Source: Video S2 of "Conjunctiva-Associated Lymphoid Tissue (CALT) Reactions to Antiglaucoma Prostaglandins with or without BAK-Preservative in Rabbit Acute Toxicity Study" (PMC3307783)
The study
The authors put antiglaucoma eye drops, with or without the preservative benzalkonium chloride (BAK), on the eyes of live albino New Zealand rabbits (15 drops of 50 µl, 5 min apart) and examine the conjunctiva-associated lymphoid tissue (CALT) by in vivo confocal microscopy and histology.

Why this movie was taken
It records one CALT follicle in the superior conjunctiva of a living rabbit at 4 h after 0.02% BAK + latanoprost drops. Single greyscale panel, laser scanning reflectance (HRT II/Rostock Cornea Module), no dye; brighter means more reflective. The caption calls it an x-z recording, with focus moving from the surface (0 µm) to 30 µm deep; the end frames look like face-on sections. The authors a check-15 µm the dome layers and 15-30 µm the intrafollicular layers. 100 frames; the printed label gives the frame number but no depth or time ("-- µm"). Frame interval not given. No scale bar; the paper's similar still images are 400 µm wide, but this is not stated for the movie.

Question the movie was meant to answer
What cells and structures are visible at successive depths of a CALT follicle after this treatment?

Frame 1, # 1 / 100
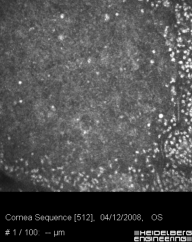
The follicle belongs to the eye's mucosal immune system. In CALT generally, a thin dome epithelium takes up antigen from the tears and passes it to dendritic cells and to a B-cell-rich follicle below, with T cells around it, while vessels and lymphatics carry lymphocytes in and out. BAK is a cationic detergent that strips the tear film and damages epithelial membranes, and the injured cells can then release signals that recruit leukocytes. The scan asks where immune cells lie through this follicle 4 h after BAK plus latanoprost, so changes between frames will mainly reflect depth rather than cell behaviour.

At this first level, presumably in the dome layers, most of the tissue is a finely granular sheet without resolvable cell borders, probably dome epithelium or closely packed, weakly reflective cells. Only a few round, highly reflective cells are scattered in it. Similar cells crowd along two sides of the sheet, and their compact, separate bodies suggest leukocytes, although reflectance cannot identify their type. If the field is 400 µm wide, the densest margin holds roughly 2,500 per mm², against about 100 in the emptiest part of the sheet. The same laboratory counted fewer than 5 inflammatory cells per mm² around saline-treated rabbit follicles and about 1,000 after 0.02% BAK alone (PMC3425577), so recruitment is a likely reading. This movie alone cannot prove it, because it has no untreated follicle and a curved dome cut by a flat plane also exposes different layers. Thin paired lines run among the marginal cells. They may be walls of small vessels, but in the paper's companion recording at this follicle's surface similar pairs lie in dark grooves between banks of cells, so narrow furrows are at least as likely.

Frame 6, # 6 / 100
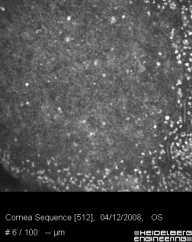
The follicle shows no visible cellular response over these frames. The whole tissue slides sideways as one piece, probably from a small eye movement or a shift against the lens, and nearly the same layer stays in focus, so the earlier expectation that changes would mainly reflect depth does not hold here.

That stability is still informative. The scattered bright cells in the granular sheet keep their spacing from one another, and the clusters along the margin keep their arrangement, including the crowded group beside the curved paired lines. The cells are therefore probably lodged in the tissue rather than carried in flowing blood, which would reshuffle them between frames. Leukocytes crawling through tissue typically move only micrometres per minute, so slow migration could easily go unseen in so few frames. No cells are seen passing between the paired lines, so their identity as vessel walls remains unproven.

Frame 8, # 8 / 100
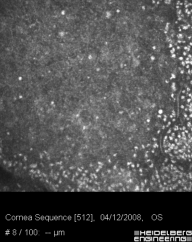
The follicle again shows no cellular response. The tissue now slides back the way it came, still nearly as one piece, as an eye rocking against the lens might, and the scattered bright cells and the marginal clusters hold their relative positions, so the newly visible cells at the margin were brought into view rather than recruited.

What the slide exposes is how the margin is organised. The crowded cells beside the curved paired lines form a compact, rounded group, with a darker, cell-poor band separating much of it from the looser cells around the granular sheet. That suggests a bounded compartment, perhaps a neighbouring lobule of lymphoid tissue or a vessel or lymphatic cut across and filled with leukocytes. The packed cells do not visibly stream, which argues against brisk flow but not against a stagnant or slow lumen. The straight and curved line pairs both follow this margin, so they could equally mark a tissue boundary or fold as vessel walls.

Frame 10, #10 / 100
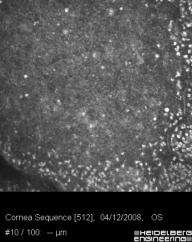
The follicle still shows no cellular response: the same bright cells persist in the granular sheet, and the marginal groups keep their order beside the paired lines. Unlike before, the tissue does not slide quite as one piece. Its displacement grows steadily across the field, to nearly twice as much on one side as on the other, most likely because the eye moved while the image was being scanned line by line, so the slightly altered cell spacings are not evidence of migration.

The movement brings more of the follicle's outer rim into view. Bright cells follow this curved edge as a belt, with a dark, cell-poor zone beyond it. The belt could be the T-cell-rich border known from other CALT, or a cut through a curved dome; reflectance cannot decide. The dark zone might be a fold, a fluid space or looser stroma. Within the sheet, a small round dark spot edged by bright points persists, so it is probably a real structure, perhaps a large cell or small pocket.

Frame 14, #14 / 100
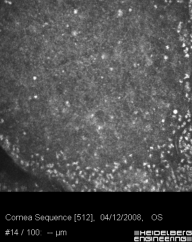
The follicle again shows no cellular response: the scattered bright cells, the marginal belt and the compact group beside the curved lines all keep their arrangement. The tissue shifts almost uniformly, without the graded distortion seen before, and the spacings hold, which supports reading that distortion as eye movement during scanning. The shift is uneven, quick at first, slow, then quick again, as an eye nudged by breathing or pulse might move, though the cause is a guess.

With the same layer still in focus, differences between the bright cells look real. One round cell at the edge of the sheet stays larger and brighter than its neighbours, so it is probably not a momentary glint. It could be a granule-rich leukocyte, a rounded or dying cell, or two cells overlapping in depth. In the belt, some bright material keeps an arched outline around a dark centre, either cytoplasm around a nucleus or several small cells around a gap. Reflectance cannot settle either case.

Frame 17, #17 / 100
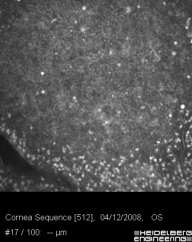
The follicle still shows no cellular response: the scattered bright cells, the large round cell at the edge of the sheet and the marginal belt keep their arrangement while eye movement carries the tissue along, with slight scan distortion.

That movement uncovers the far side of the dark zone beyond the belt. Small bright cells lie there too, so the zone is a tapering gap between two cell-bearing tissues rather than the outer limit of the immune cells. Its darkest part is nearly featureless and sharply edged on the follicle side, which makes a fluid-filled furrow between neighbouring domes, or a lymphatic space, more likely than loose stroma, where reflective fibres would be expected. In other mucosal lymphoid tissue, lymphatics do run beside follicles and drain lymphocytes. No cells are seen inside or crossing the gap, so brisk blood flow is unlikely, but a lymphatic cannot be told from a fold without seeing it at other depths.

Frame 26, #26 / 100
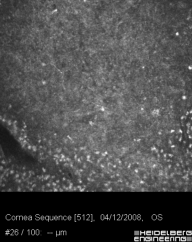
The follicle is now being sampled at a different level, presumably deeper, although the label gives no depth. Several bright round cells in the granular sheet fade while keeping their positions, three of them almost into the background, whereas the large marginal cell stays nearly as bright as before. Neighbouring structures sharpen over the same frames, so these cells are leaving focus rather than dying or departing, and the large cell probably extends deeper than they do or lies a little lower.

The new level shows finer architecture. A thin, bent thread comes into view in the sheet, and faint streaks lie around a bright point near the small dark spot, itself now fading. They could be dendritic-cell processes, reticular fibres or a fine nerve; no cell body clearly joins the thread. A granular cluster nearer the margin also sharpens, perhaps a large cell or several small ones.

The dark gap persists with its sharp follicle-side edge, so it has some depth, which fits either a furrow or a lymphatic. The paired lines fade unevenly beside a lasting dark strip, leaving vessel wall and tissue boundary both possible. The cell-rich belt remains, with no sign of recruitment.

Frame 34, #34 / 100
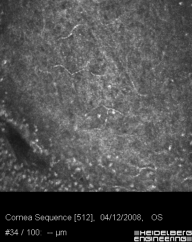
The focal plane is moving into the follicle's supporting framework, and the cells show no visible response. The bent thread in the sheet lengthens at both ends, while other fine threads, some branched or kinked, sharpen one after another in fixed places. That fits an existing tilted network coming into focus rather than growth. Most have no cell body and run too far to suit simple dendritic-cell processes, so reticular fibres, fine nerves or collapsed capillaries are more likely. One branched thread passes beside the persistent bright point, which may be a dendritic cell or a leukocyte resting on a fibre.

The cells around the paired lines fade, and much of the nearby belt thins to granular tissue and threads. On this side, the belt was therefore probably a shallow cell-rich layer cut obliquely by the curved dome, which weakens the T-cell-border reading. Cells beside the dark gap persist, some in a beaded row. The gap narrows and blurs but contains no visible cells, so furrow and lymphatic both remain possible.

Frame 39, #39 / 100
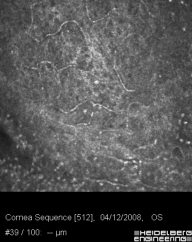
The focal plane has moved further into the follicle's supporting network, with no visible response from the cells. Separate thread segments now join: one near the top of the sheet continues into an arch, and the branched thread gains a long side arm and angular turns. These changes appear in fixed places across the sheet over only a few frames, far too coordinated for growth, so existing strands are coming into focus.

The wide spaces between branches weaken reticular fibres, whose mesh in other lymphoid tissue is usually finer. Collapsed or very narrow capillaries fit the curves and junctions, and a dark line runs along part of one strand like a lumen, but no cells are seen flowing, and fine nerves remain possible. The bright point touching the branched thread dims as the thread sharpens, so it is probably a separate cell at another level rather than a dendritic-cell body joined to it. Sideways movement brings bright cells at the opposite margin into view, which is not recruitment.

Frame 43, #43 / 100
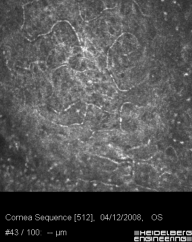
The follicle's thread network now looks more like a capillary bed. One strand extends into a wide loop, the arch runs on towards a bright, star-like convergence, and the branched thread's side arm joins a long sweeping curve. These parts emerge in place over a few frames, so the focal plane is still crossing existing structures. Meanwhile the bright segments and gaps along several strands rearrange from frame to frame, while the bright cells beside them keep their places. Blood cells passing in single file could do this, whereas nerve beads should stay fixed. No cell can be followed between frames, however, so neither flow nor its direction is established, and small focus changes or speckle may contribute.

At the convergence, parallel lines meet fine radiating fibres beside a rounded dark area. This could be a vessel junction with supporting fibres, or a dendritic cell with processes; its contrast identifies neither. Migration or recruitment is not visible.

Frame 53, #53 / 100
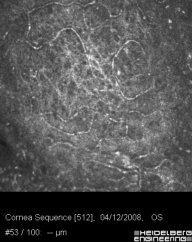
The follicle's core now shows a finer mesh beneath or between its wide vessel-like loops, as focus shifts slightly with no sign of migration. The star-like convergence resolves into straight strands: the arch runs through it, and two nearly parallel branches with cross-links head towards the base of the loop. This weakens the dendritic-cell reading and favours a vessel junction with supporting fibres. The mesh around small dark spaces could be reticular fibres holding weakly reflective lymphocytes, which is a guess.

The central bright cell fades in place, while another sharpens inside the loop and then stays put, so both changes fit depth. By contrast, very bright bodies flash at least three times on one stretch of a strand near the branched thread, each strong for about a frame, and the stretch looks nearly empty just after the brightest. A focus change in one direction would brighten or dim that stretch only once, so blood cells passing through a perfused capillary explain the repeats better. No body can be followed from frame to frame, so direction and speed stay unknown. The branching dark strip with bright edges at the margin persists, strengthening its reading as a vessel lumen.

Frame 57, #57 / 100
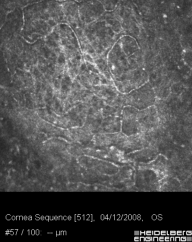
The follicle's capillary-like loops form a linked mesh, with no visible response from its immune cells. Below the wide loop, the vertical strand, joined to the neighbouring arch a few frames ago and then briefly broken, rejoins it within one frame, and the outline next nearly closes around a small island of tissue. A faint strand continues from the loop's end towards this ring. Such an interconnected, closed mesh favours capillaries over nerves, which seldom form closed meshes. The ring's new parts appear in place while the tissue drifts as a whole, so focus, not growth, reveals them. The gap that opened and shut so quickly suits uneven filling with blood cells at least as well.

Bright segments on the side arm beside this ring shorten to one spot, then break into faint dots. The same stretch flashed and emptied repeatedly just before, and the bright cell inside the loop keeps its brightness, so passing blood cells are likelier than a change in depth, although none can be tracked.

In the core, the rounded dark spaces stand out more clearly between mesh strands and keep their arrangement. They could be weakly reflective lymphocytes or groups of them. The bright cell inside the loop stays lodged.

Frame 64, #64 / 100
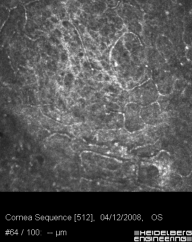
The follicle's core is losing its overlying capillary-like strands to a finer mesh, as focus apparently passes deeper. The arch and the lower-left curve fade, and the wide loop's inner side blurs into the mesh. On the outer side, a strand from the loop's base sharpens into a cup and joins the ring, while another faint loop appears farther out. Vessels fading over the core as others emerge toward the rim suggest a capillary basket draped over a dome, though tissue tilt also contributes.

Where the arch meets the core, bright bodies change shape and brightness repeatedly, and those on the ring's side arm also come and go. The lodged cell in the loop stays steady, so these reversals favour passing blood cells more than a one-way focus change, but none can be tracked.

The mesh's dark spaces keep their places. If the field is 400 µm wide, the smaller ones could be single lymphocytes, while the largest, about 20 µm, would suit a cell group or macrophage better.

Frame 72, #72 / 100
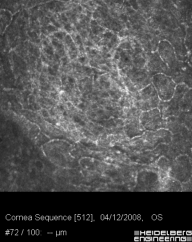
The follicle's core now shows mostly lymphoid mesh, while its capillary-like network has shifted to the rim, as focus apparently goes deeper. The wide loop and the ring's side arm fade into the mesh, and the lodged cell dims in place. Over the same frames, the outer cup closes into a complete loop, and other loops sharpen beyond it and beside the dark gap. Because vessels emerge on more than one side of the core, a draped capillary basket now explains the pattern better than tissue tilt alone.

Within the core, a bright point extends into a short branched structure, part of which becomes two bright edges around a dark line. It may be a capillary dipping into the follicle; a dendritic cell is possible, but its processes would not normally enclose a lumen. The central mesh is finer and dimmer than its surround, which could reflect denser lymphocytes, although no germinal centre can be identified. No migration is visible.

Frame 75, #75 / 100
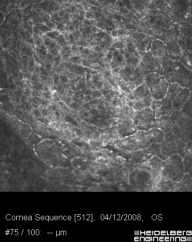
The follicle shows no visible cellular response, while a small focus change fills in more of its rim plexus. The tissue drifts as a whole, yet neighbouring loops join in place: a cup now links the upper loop to the strand outside it, and a loop on the far side of the rim meets its neighbour. This many-sided mesh further favours capillaries over nerves.

Within the core, the dark line with bright edges persists, so a small vessel remains plausible. One edge looks beaded for a single frame and then continuous again, which could be a passing blood cell or speckle and is not evidence of flow.

A bright body in the core stays put while fine strands beside it become clearer in two directions. It could be a dendritic cell with processes, but if the field is 400 µm wide one strand reaches about 50 µm, so a cell resting on reticular fibres, or a fibre junction, is at least as likely. The mesh's dark spaces largely hold their arrangement, consistent with lodged lymphocytes.

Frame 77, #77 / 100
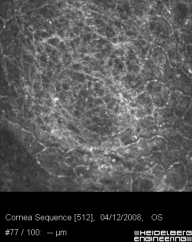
The follicle's lymphoid mesh stays in place with no visible immune response, while a small focus change, probably slightly deeper, replaces some fine structures in its core. The possible small vessel shows its two bright edges most clearly midway, then breaks up into a few points on the same line, one of them a little beyond its former end. A capillary or a pair of short fibres leaving the focal plane would fade this way, but points at new places on an unchanged line could also be blood cells inside it. A short curved strand sharpens in the dim centre over the same interval.

At the rim, part of the upper loop's connection fades while a strand joins the top of the loop beside the dark gap, again exposing different parts of a tilted, capillary-like plexus.

Below the core, a round bright cell sharpens in place beside a dark slit. It could be a leukocyte next to a vessel or lymphatic, but it does not visibly cross the edge, so trafficking is not shown. The mesh's dark spaces largely keep their arrangement, and one becomes crisper, perhaps a single weakly reflective cell.

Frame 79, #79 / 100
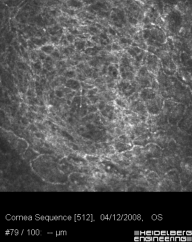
The follicle shows no sign of immune-cell migration, while the broken row of points left by the possible small vessel fills into a straight, beaded strand running toward the dim centre. It is faint and interrupted at the start, abruptly long and bright, then shorter with a bright point partway along, while nearby mesh spaces keep their places. Because it lies on the line already held by the vessel's bright edge, it is probably the same capillary or fibre followed farther along its slope rather than a new structure. A slow change in depth would extend the strand, but would hardly light different points along it from frame to frame; blood cells passing through a fine capillary could, though none can be matched between frames.

The short curved strand in the centre fades, so it spans little depth or was itself a passing body. At the rim, an upper arch sharpens and its wall joins a neighbouring strand while a lower loop weakens, adding another level of the capillary-like plexus.

The round bright cell below the core now sits more clearly within a dark hollow. It could be a leukocyte inside a vessel or lymphatic, or in a tissue space; it stays put, so trafficking remains unshown.

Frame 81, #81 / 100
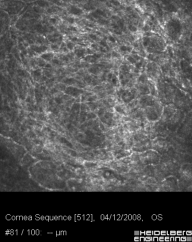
The follicle shows no immune-cell migration, while another small focus change alters the framework visible in its core. The straight strand stays in place relative to nearby mesh spaces as the tissue drifts. A faint cross-strand near its upper end becomes clearer, while its lower beaded part dims. This persistence means a fixed fibre or fine capillary, and beads that keep changing along a fixed line lean toward a capillary. The crossing could be a true junction or two strands overlapping in depth.

At the rim, the long strand above the core breaks up and an outer branch fades, while the side of one loop and a lower arch sharpen. The capillary-like plexus is thus still being cut at different levels.

The round cell below the core dims to a bright centre within a ring, inside a spindle-shaped dark space. This fits a leukocyte lodged in a small vessel or lymphatic, but defocus can also create rings, and it does not visibly travel along the space.

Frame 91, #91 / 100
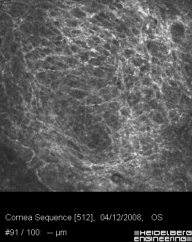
The follicle's lymphoid mesh now dominates as its capillary-like loops fade around the rim, consistent with focus passing below much of that plexus. Loops above and beside the core lose their walls, and the arch below it goes, while a hooked strand sharpens beside the dark gap. The mesh's rounded spaces stand out better, probably as lymphocytes or small groups of them framed by reticular fibres. No migration is visible.

In the core, the straight strand dims overall while its cross-strand lengthens toward the brighter mesh. Their separate timing favours two fibres or fine capillaries overlapping in depth over a true junction. Bright beads light different points along the straight strand in separate frames, and a body flashes inside the dim centre beyond its lower end in a single frame. Repeated brief bodies on one fixed line suit blood cells in a fine capillary, although none can be followed.

The round body below the core loses its solid centre and becomes a ring, at times with a faint central dot. A compact body going out of focus can look like this, so a lodged leukocyte fits as well as a small vessel cut across. A small bright spot at the edge of its hollow comes and goes, perhaps a passing cell. Near the large dark oval, a bright body that stays throughout is framed by an increasingly clear ring, possibly a leukocyte in a lumen.

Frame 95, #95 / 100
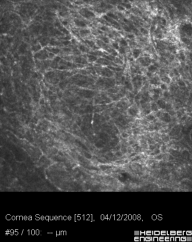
The follicle's lymphoid mesh keeps its arrangement with no visible cell migration and changes only gradually, as focus creeps on slowly. The straight strand in the core behaves differently: faint at first, it breaks up, returns with a bright stretch, and then carries a very bright point farther down its line. The mesh around it does not revert to an earlier appearance when the strand recovers, so a wavering focus explains this poorly, and blood cells passing along a fine capillary fit better. The point's apparent advance toward the dim centre rests on two frames, so direction is not established.

The round body below the core keeps its ring and then is lost within a single frame, leaving a dark hollow with at most a faint patch at its side. It had faded slowly from solid to ring before, and the nearby mesh hardly changes now, so the body may have shifted or been carried off. The eye jumps sideways in the same frame, so a brief jolt in depth cannot be excluded.

Near the large dark oval, a dark line sharpens between two bright edges, probably a small vessel with a lumen or two parallel fibres. At the rim, the hooked strand fades.

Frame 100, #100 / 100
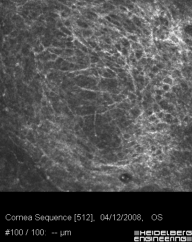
The follicle ends the scan as a lymphoid mesh held in place, with no visible migration or recruitment, while focus creeps slightly farther. In the core, the visible part of the straight strand shifts down its own line past its fixed neighbours, as a tilted capillary or fibre cut at successive depths would. Its bright points do something else: the one at the old end is gone by the next frame, and two others light up farther down in one later frame. Passing blood cells remain the better reading, although none can be followed.

Below the core, a compact bright body appears in the dark hollow, is gone for one frame and shows again. It lies against one side of the hollow, whereas the earlier body sat near the middle, and the mesh around it has not returned to its earlier appearance. Refocusing on the same lodged cell therefore looks unlikely; a cell that shifted within a lumen, or successive cells in a small vessel or lymphatic, fits better, though a jolt in depth remains possible.

Beside the core, two adjoining rings sharpen around dark centres. If the field is 400 µm wide, they are roughly 15 µm across, fitting large lymphoid cells, macrophages or small vessels cut across. This architecture cannot be called a BAK response without an untreated follicle. In the paper's companion depth scan, made after a different BAK-containing drop, a similar mesh surrounds a dim centre, so it is not peculiar to this treatment.

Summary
CALT guards the eye surface: in general, its dome epithelium takes up antigen, its follicle organises lymphocytes on a stromal mesh, and vessels bring cells in and out. This movie mainly moves through that architecture while the eye drifts. In frames 1–17 focus hardly changes, and the follicle appears as a granular sheet with few bright cells, probably leukocytes, which crowd at its margin beside a dark, sharply edged gap. From about 20 focus moves steadily one way, more slowly near the end. Between 26 and 43 these cells fade in place and thin strands appear, joining by 53–57 into wide loops and a nearly closed ring that favour capillaries over nerves. From 64 to 77 the loops fade over the core and emerge around its rim, as if a capillary basket draped the dome. By 91–100 a lymphoid mesh dominates, its dark spaces probably holding lymphocytes. Brief bright bodies flash repeatedly at fixed places on the strands while lodged cells stay steady, which supports blood flow, although direction and speed cannot be read. Neither migration nor recruitment is seen happening.

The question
The movie answers this partly. It shows a clear order of structures: scattered and marginal bright cells in a granular layer (1–17), vessel-like loops over a finer mesh (53), loops mainly at the rim (77), then mesh with dark spaces, small rings and a bright body in a hollow (98, 100). The early frames plausibly match the dome and the later ones the intrafollicular layers, but no depths are printed and focus advances at an uneven rate, so boundaries at 15 or 30 µm cannot be assigned. Reflectance does not identify lymphocytes, dendritic cells or macrophages. The crowding at the margin, roughly 2,500 bright cells per mm² in its densest part if the field is 400 µm wide, far exceeds the fewer than 5 the same laboratory reported around saline-treated follicles and also its roughly 1,000 after 0.02% BAK alone (PMC3425577). Recruitment after the drops is therefore likely, but without an untreated follicle in the movie it cannot be proved or split between BAK and latanoprost. The mesh is probably ordinary architecture, since a companion scan after another BAK-containing drop shows it too.

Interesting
1. Capillary-like loops leave the core and surround it on several sides (53–77), and they seem perfused. Between 40 and 65, about 70% of single-frame flashes fell on strands covering a fifth of the area, and one short side arm flashed in at least six separate frames. A straight strand running toward the dim centre also carries bright points at changing places (77–98). Confidence is fairly high for the network and moderate for flow, because bright strands also give stronger speckle. Intravenous fluorescent dextran and faster imaging, with CD31 staining of the same follicle, would test it.

2. The deep core has a dim centre with sparse strands, ringed by brighter mesh (77, 100). This could be densely packed B cells or a germinal centre, or merely curvature and uneven focus. The companion depth scan shows a similar centre, so it is not unique to this follicle. Confidence in its identity is low. Depth-calibrated stacks matched to sections stained for B cells, Ki-67 and follicular dendritic cells would decide.

3. A round body sits in a dark hollow below the core, softens to a ring, is gone by 95, and a bright body is back, off centre, at 98 and 100, while the surrounding mesh does not return to its earlier appearance. A cell shifting in a lumen, or successive cells in a vessel or lymphatic, is likelier than one lodged leukocyte refocused. Confidence is low to moderate. Fixed-depth, timed imaging with labelled leukocytes and a vascular tracer, then LYVE-1 staining, would separate these.

